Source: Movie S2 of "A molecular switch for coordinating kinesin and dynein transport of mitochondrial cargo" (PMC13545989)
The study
The authors built a synthetic cargo, self-assembling protein nanocages (I3-01, about 25 nm) fused to the cytoplasmic part of the mitochondrial receptor Miro1. They express it in human hTERT RPE-1 cells with or without TRAK1 or TRAK2, adaptor proteins that can bind both kinesin-1 and dynein, and study how the adaptors control its transport.

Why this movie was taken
It is part of the basic description of the cargo assay. The cargo carries a HaloTag labelled with a photoactivatable dye (PA-JF646) and is filmed after local photoactivation. Three conditions play one after another: (a) no TRAK, (b) TRAK1, (c) TRAK2. A title card opens the file, and a DIC or TRAK2-mScarlet still before each condition shows cell orientation. In the last frame the cargo appears dark on a light background, with labels for the nucleus and the direction of the cell edge. Time step 0.2 s; clock in mm:ss; scale bar 5 µm. Many frames in the file are repeats.

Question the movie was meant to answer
How does the photoactivated cargo move in each condition, and does its movement differ between them?

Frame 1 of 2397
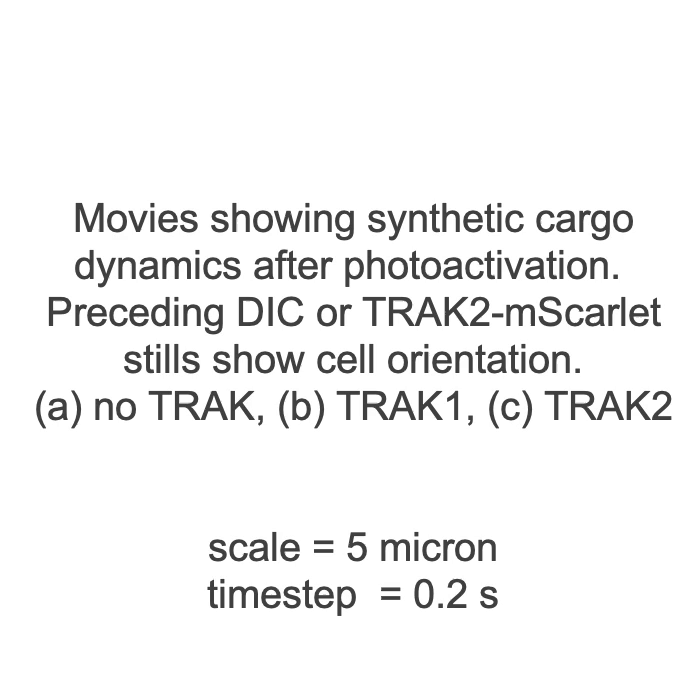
The system is a stripped-down version of mitochondrial transport, built inside human RPE-1 cells. Normally Miro1, anchored in the outer mitochondrial membrane, recruits the adaptors TRAK1 or TRAK2, which can bind both kinesin-1 and dynein. In cells of this kind microtubules mostly point their plus ends outward, so kinesin-1 should carry cargo toward the cell edge and dynein toward the nucleus and centrosome. Here the mitochondrion is replaced by a 25 nm protein nanocage displaying many copies of Miro1's cytoplasmic part, which removes the organelle's size, its fission and fusion, and its other tethers.

Photoactivating the PA-JF646 dye on the HaloTag marks only the cages in one small region, so their later spread reports how they leave it. Cages without engaged motors should spread by diffusion, in all directions. Cages coupled to motors should run along tracks at roughly a micrometre per second, a speed known from other work, and their direction would show which motor prevails. The no-TRAK cells test whether Miro1 alone, perhaps with endogenous TRAK, is enough.

No cell is in view yet: this title card only gives the order (no TRAK, TRAK1, TRAK2) and the 0.2 s time step, fast enough to follow such runs. The state of the cargo is still unknown.

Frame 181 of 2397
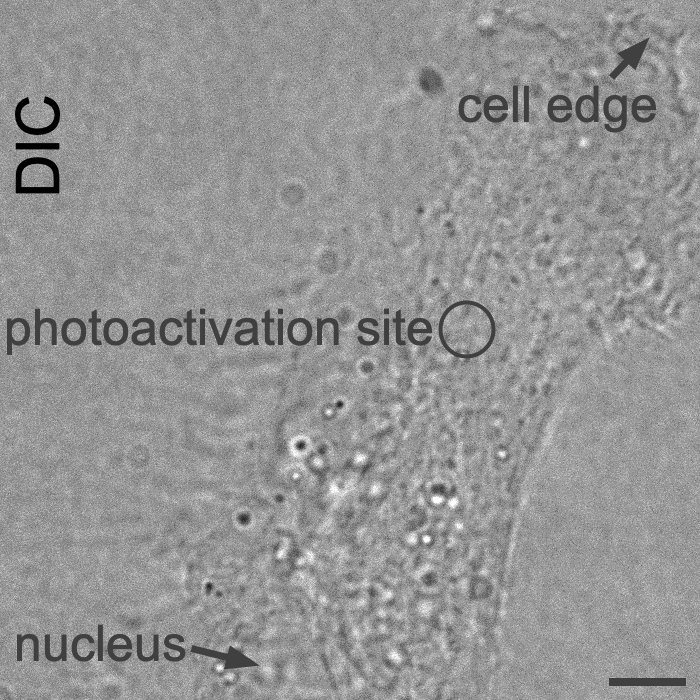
The RPE-1 cell, probably the no-TRAK cell given the title card's order, is stretched between a thick, organelle-rich region toward the nucleus and a thin lamella toward its edge. Refractile vesicles or lipid droplets crowd the nuclear side, while the lamella holds only sparse, small granules. Faint streaks run along the cell's long axis; they are probably stress fibres or elongated organelles. Microtubules are not resolved here, but in cells of this shape they usually run the same way.

The photoactivation site, about 3.5 µm across, lies between these regions, with roughly 20 µm or more of cytoplasm toward either end. That leaves room to tell the mechanisms apart: a motor moving at about 1 µm/s could cross this distance in tens of seconds, whereas a diffusing cage would probably need minutes. The 25 nm cages are too small to identify by DIC, and a still cannot report movement, so the cargo's behaviour remains unknown.

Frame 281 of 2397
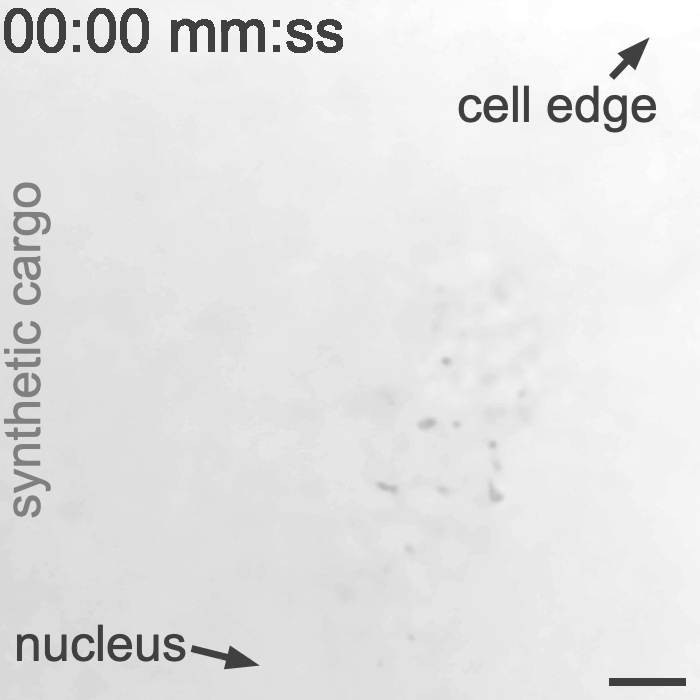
At the start of the recording, the no-TRAK cell shows no concentrated pool of activated cargo at the photoactivation site. Only faint, mottled signal surrounds it, so this frame probably precedes the main activation pulse, or else freely diffusing cages have already thinned out between the pulse and this exposure. One still cannot separate these.

The PA-JF646 signal instead sits mainly in discrete spots on the nuclear side, about 2 to 20 µm from the site, within the organelle-rich cytoplasm seen by DIC. Several are elongated and around 1 µm long, too large for a single 25 nm cage, which would appear as a diffraction-limited point. They may be cage clusters, cages or dye held in lysosomes, or autofluorescence. Their nuclear-side position therefore should not be read as dynein transport: they could have been there before activation. They give a baseline against which newly activated, moving cargo can be judged.

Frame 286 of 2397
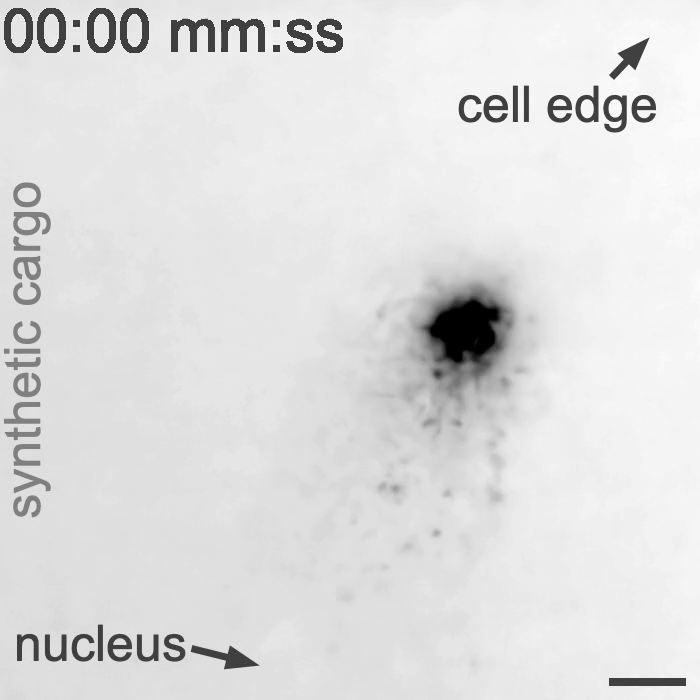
The PA-JF646 dye on the cargo has now been switched on, creating a dense pool of activated cages about 4-5 µm across at the photoactivation site. Because this pool was absent at the previous time point, that frame did precede the main pulse; the cages had not already dispersed.

Fainter signal reaches about 15 µm toward the nucleus but only a few micrometres toward the cell edge, all while the clock still reads 00:00. A motor at about 1 µm/s would cover less than 1 µm in that time, so this lopsided halo is not evidence of dynein transport. More likely, stray activation light labelled cages in the thicker nuclear-side cytoplasm, with some early diffusion near the pool. Several distant spots lie at or near their pre-activation positions, consistent with pre-existing clusters or organelles. Short streaks beside the pool could be cages on microtubules or squeezed between organelles. The saturated core hides any structure within it.

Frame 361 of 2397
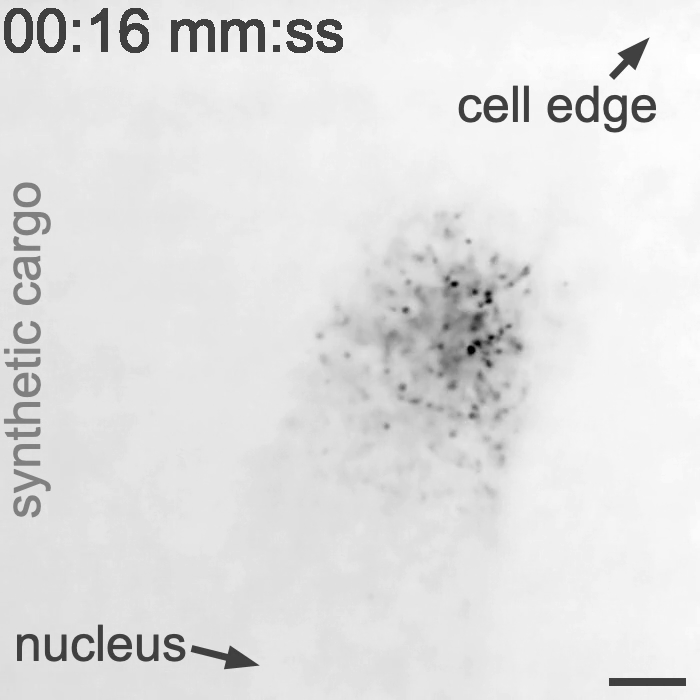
The no-TRAK cages are dispersing from the activation site mostly as diffusing particles would. Within 3 s the saturated pool loosens into separate puncta, and by 16 s these reach roughly 7-10 µm toward the nucleus and several micrometres toward the edge and sides. The densest part stays near the original site and fades, which fits dilution plus some bleaching. The core of the cloud broadens at a rate that suggests a diffusion coefficient of about 0.1-0.2 µm²/s, plausible for particles this size in crowded cytoplasm. At that rate few cages could travel 7-10 µm in 16 s, so the farthest ones probably began in the stray-activated halo.

No front runs toward the nucleus or the edge, so Miro1 alone does not drive obvious collective transport here. The cloud's sharper flank may mark the cell's side or thinner cytoplasm. Short rows of puncta could be cages briefly on microtubules, so rare motor runs are not excluded.

The distant nuclear-side spots have largely disappeared, weakening my earlier reading of them as fixed organelles; they may have moved or bleached.

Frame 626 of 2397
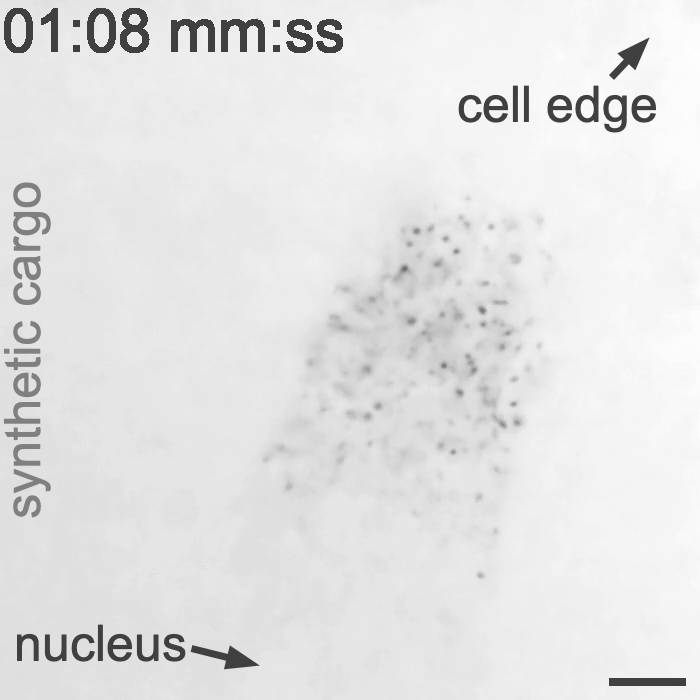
The no-TRAK cages keep spreading by what looks like diffusion, and the cytoplasm's shape increasingly sets where they go. Between 16 and 68 s the dense pool at the activation site gradually dissolves into scattered puncta. Nine-tenths of the detected puncta lie within about 11 µm of the site at 68 s, against about 9 µm at 16 s, with the farthest near 15 µm on the nuclear side. This slow widening suits a diffusion coefficient of about 0.1-0.2 µm²/s; steady motor transport at 1 µm/s could have carried cages about 50 µm. Puncta followed from frame to frame show no average drift along the nucleus-edge axis.

The cloud now spans a wedge with fairly straight flanks, perhaps the cell's sides or the start of thinner cytoplasm. Its main body spreads less far toward the edge, about 8-9 µm, probably because the lamella is thin or crowded rather than because dynein pulls cages inward: no cluster forms on the nuclear side. From about 42 s a few isolated puncta do appear about 15 µm out in the lamella, too far for most diffusing cages, so stray activation or a rare motor run may explain them. Overall signal drops through dilution, bleaching and perhaps loss from focus.

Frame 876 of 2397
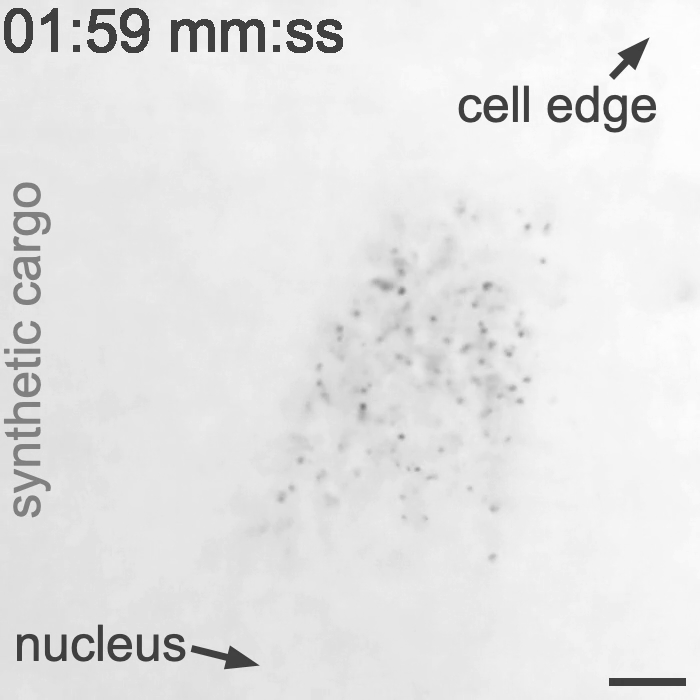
The no-TRAK cages continue to mix by what looks like diffusion, with no directed drift of individual puncta toward the nucleus or the edge. Puncta rearrange throughout the cloud, and by 01:59 the cages are thinner and more evenly spread. The middle of the population now sits about 2.5 µm to the nuclear side of the site, a shift of less than 1 µm since 68 s. Wider, thicker cytoplasm on that side probably accounts for it, because diffusing cages fill the space available to them. Motors with a steady bias would by now have emptied the site or built up an accumulation at one end; neither is seen.

The main cloud's outer limit barely advances, still about 15 µm on the nuclear side. Diluted cages probably become too sparse and bleached to see there, though crowding may also hinder them, so the farthest puncta give only a rough diffusion estimate.

Isolated puncta keep appearing several micrometres beyond the flank on the edge-facing side, and a few deep on the nuclear side around 01:34. If those on the edge-facing side are cages in the same cell, that flank is thin or obstructed cytoplasm rather than the cell's side. A rare motor run or stray activation could have placed them there.

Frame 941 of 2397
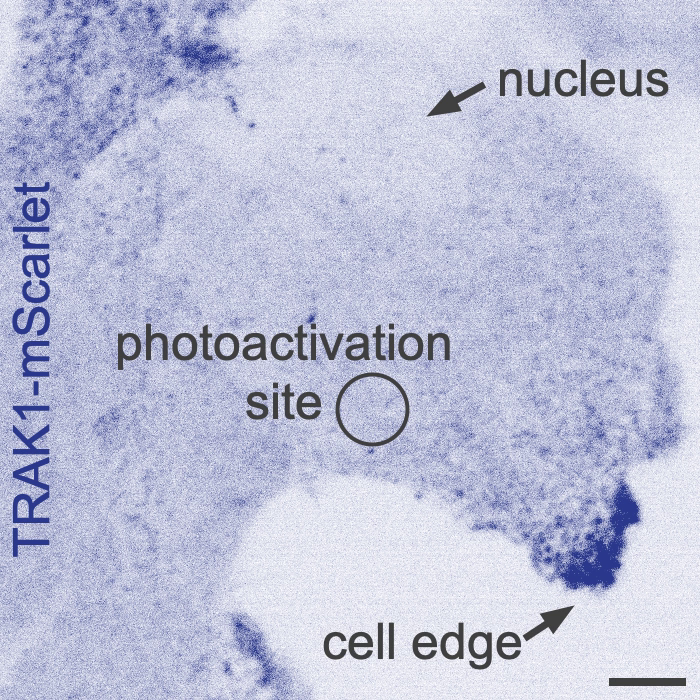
The movie now turns to a TRAK1-expressing cell, where the adaptor is strongly concentrated at one tip of the cell edge. TRAK1-mScarlet forms a dense cap there, about 16-19 µm from the photoactivation site, with puncta and small ring-like structures just behind it and only weak, fairly even signal through most of the cell body. A smaller dense patch lies at another edge across the gap, in this cell or a neighbour, so the pattern is not unique to one tip. TRAK1 shows no comparable build-up near the labelled nucleus.

This is the pattern expected if kinesin-1 carries TRAK1 complexes toward microtubule plus ends faster than diffusion or dynein returns them. A thick or ruffled tip could add signal, though thickness alone seems unlikely to explain so sharp a cap. The rings may be TRAK1 around vesicles or mitochondria, which this still cannot identify.

The still shows where TRAK1 is, not cargo moving. It does set a test: kinesin-driven cages should leave the site toward this tip within tens of seconds and collect there, unlike the spreading no-TRAK cloud.

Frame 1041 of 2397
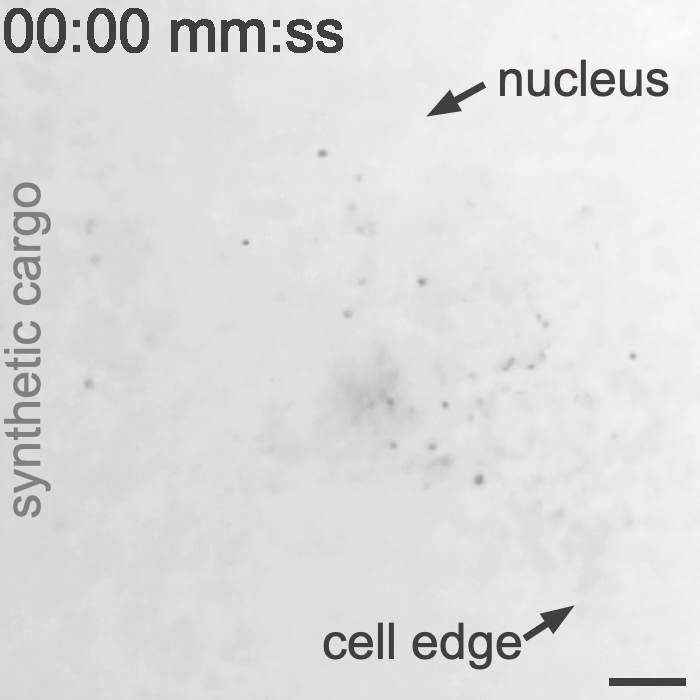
The TRAK1 cell's recording starts with little activated cargo, probably just before the main activation pulse, as in the no-TRAK sequence. Only a faint haze about 4-5 µm across lies at or slightly nuclear-side of the site. It could be weakly pre-activated cages, out-of-focus signal or autofluorescence, and this frame alone cannot show whether it is already dispersing.

Discrete spots lie on both the nuclear side and the side toward the TRAK1-rich tip, including short curved rows several micrometres from the site. The rows could be cages or small clusters along microtubules, but also spots on organelles, and one still shows no runs.

The TRAK1-rich tip itself carries only faint, mottled PA-JF646 signal. This does not argue against kinesin-1 transport: cages already gathered there would stay dark unless their dye had been activated. It provides a useful low baseline, so a later rise at the tip would probably report cargo arriving from the activation site.

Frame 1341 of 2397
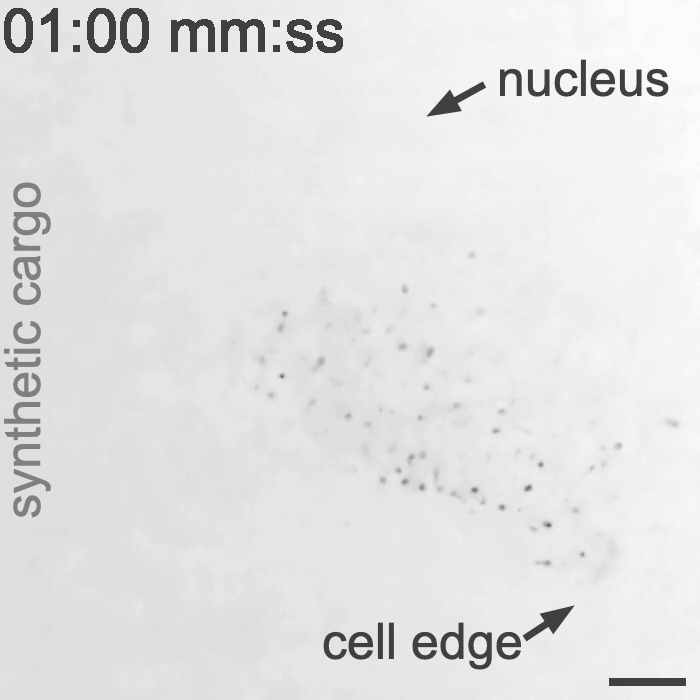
With TRAK1 present, cages now move with a net bias toward the cell edge, unlike the no-TRAK cages, which spread without drift. After activation they form a cloud of puncta and short streaks, still largely centred on the site at 20 s. By 22-30 s a few puncta lie about 14-15 µm away, near the tip where TRAK1-mScarlet was concentrated. By 60 s a trail of puncta links the site to that tip along the cell's flank, while the site itself has thinned out.

The likeliest driver is TRAK1-recruited kinesin-1 on microtubules running to the tip. Reaching it in under 30 s needs a net speed of about 0.5-0.6 µm/s, so the cages are probably running intermittently. They do not leave as one wave: many linger, and some puncta spread several micrometres toward the nucleus, by diffusion or occasional dynein runs. Arriving cages are beginning to collect at the tip: puncta in or within 3 µm of the TRAK1 cap rise from almost none at 10-20 s to about seven by 60 s. A faint crescent there does not brighten over this time, so it is not itself evidence of arrival.

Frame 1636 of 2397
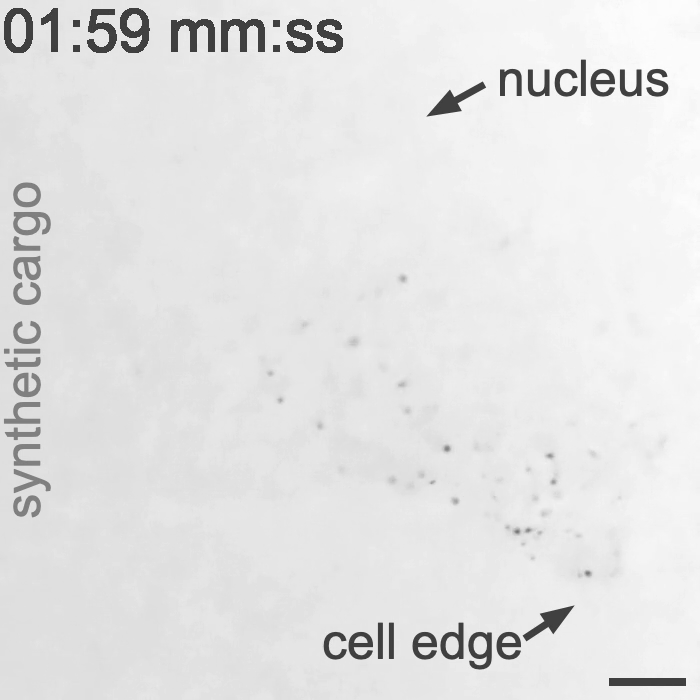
The TRAK1 cages keep shifting toward the cell edge, gradually as a population but partly through fast individual runs. Between 60 and 119 s puncta within 3 µm of the activation site fall by more than half, while those more than 10 µm out toward the tip rise from about 13 to 18. Bleaching cannot raise numbers, so this redistribution shows net transport, probably by TRAK1-recruited kinesin-1. One isolated cage starts on the nuclear side and covers about 11 µm almost straight toward the tip between 88 and 98 s, at roughly 1.1 µm/s, a kinesin-like speed. Most other straight excursions are also outward, at about 0.7 µm/s. The no-TRAK cloud was still spread around its site at this age.

The cages do not pack into the very tip as sharply as TRAK1 does. Puncta occupy the cap and the 7 µm behind it at similar density, about three times that just further back, and the faint crescent still does not brighten. Cages may detach and diffuse back, make dynein runs, or catch on organelles, with bleaching hiding some arrivals. A few stragglers persist on the nuclear side, but none build up there.

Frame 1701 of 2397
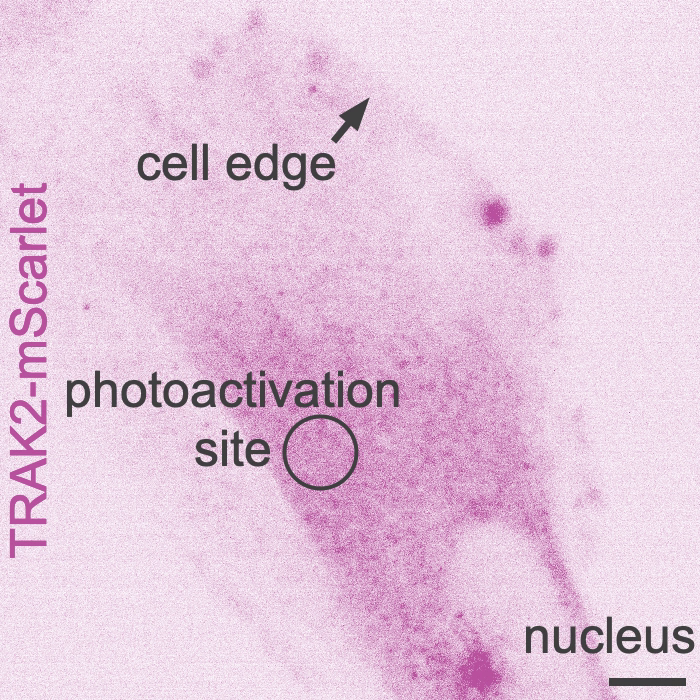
The movie now turns to a TRAK2-expressing cell, where the adaptor's distribution is nearly the reverse of TRAK1's. TRAK2-mScarlet is densest in a compact cluster about 2-3 µm across beside the pale, oval nucleus, with small puncta around it. It is otherwise spread finely through the cell body and fades in the lamella, probably partly because the cytoplasm thins there.

A single juxtanuclear focus is what dynein would produce by carrying TRAK2 complexes to microtubule minus ends, so the cluster probably sits at the centrosome. No centrosome marker confirms this, and an aggregate or a lysosome-rich region could look similar. A few spots at the cell edge mean that some kinesin-1 delivery is not excluded, though they could also be edge vesicles; there is no cap like TRAK1's.

The still shows no cargo. If dynein prevails, cages should leave the site toward this cluster, about 17-18 µm away, and collect there.

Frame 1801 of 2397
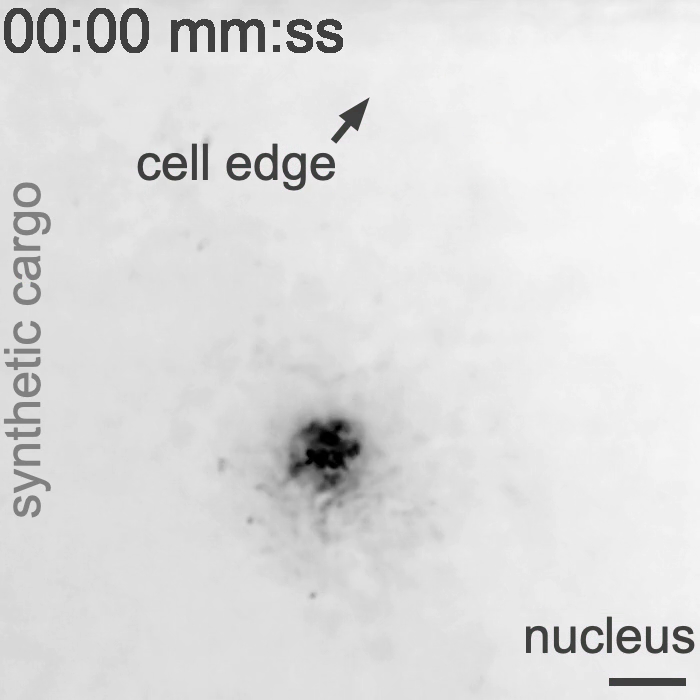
The TRAK2 cell's recording begins with its activated cargo already concentrated at the photoactivation site, so the main pulse has probably just been delivered, unlike the nearly blank first frames of the two earlier cells. The pool is about 4-5 µm across and clumpy, perhaps because cages cluster there or because organelles exclude them from parts of the site.

Fainter haze and short streaks reach about 6-9 µm into the nuclear-side cytoplasm, and less far toward the cell edge. That lean is what early dynein transport could produce, but the no-TRAK cell had a similar lopsided halo at 00:00, so stray activation in thicker cytoplasm explains it equally well. A few puncta lie beyond the TRAK2-rich flank, perhaps in thin cytoplasm or a neighbouring cell.

The juxtanuclear region where TRAK2-mScarlet clustered shows no distinct PA-JF646 focus. As at the TRAK1 tip, any unactivated cages there are invisible, so this is a useful baseline: a focus appearing later would probably report arriving cages.

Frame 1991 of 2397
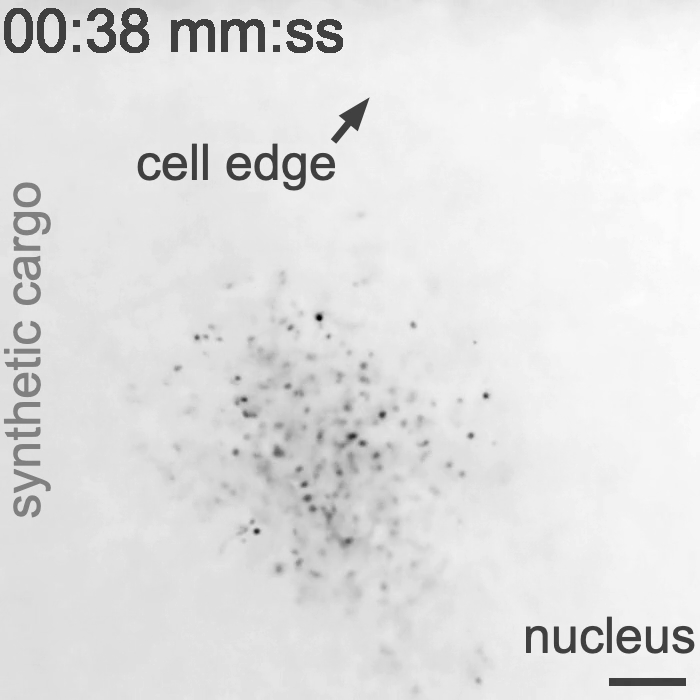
The TRAK2 cages leave the activation site in all directions, without a net shift toward the nucleus, although single cages can run fast along tracks and reverse. The dense pool breaks into separate puncta within about 6 s and keeps thinning. By 38 s most lie within roughly 10 µm, still centred near the site, much like the no-TRAK cloud.

Diffusion probably explains most of this, but not every cage. One bright punctum runs about 9 µm directly away from the juxtanuclear TRAK2 cluster between 4 and 11 s, at about 1.2 µm/s. It pauses almost 13 µm from the site, and from 14 to 19 s what appears to be the same punctum travels back about 5 µm toward the cluster at about 1 µm/s. Both speeds suit motors, so kinesin-1 and then dynein probably moved this one cage in turn. At 38 s a few faint puncta also lie 15-18 µm away on the nuclear side, perhaps carried by dynein. A spot was already at the TRAK2 cluster by 2-6 s, too soon to have come from the site, so some may be stray-activated cages. They form no compact focus. Such opposing runs, if common, would spread cages without net drift.

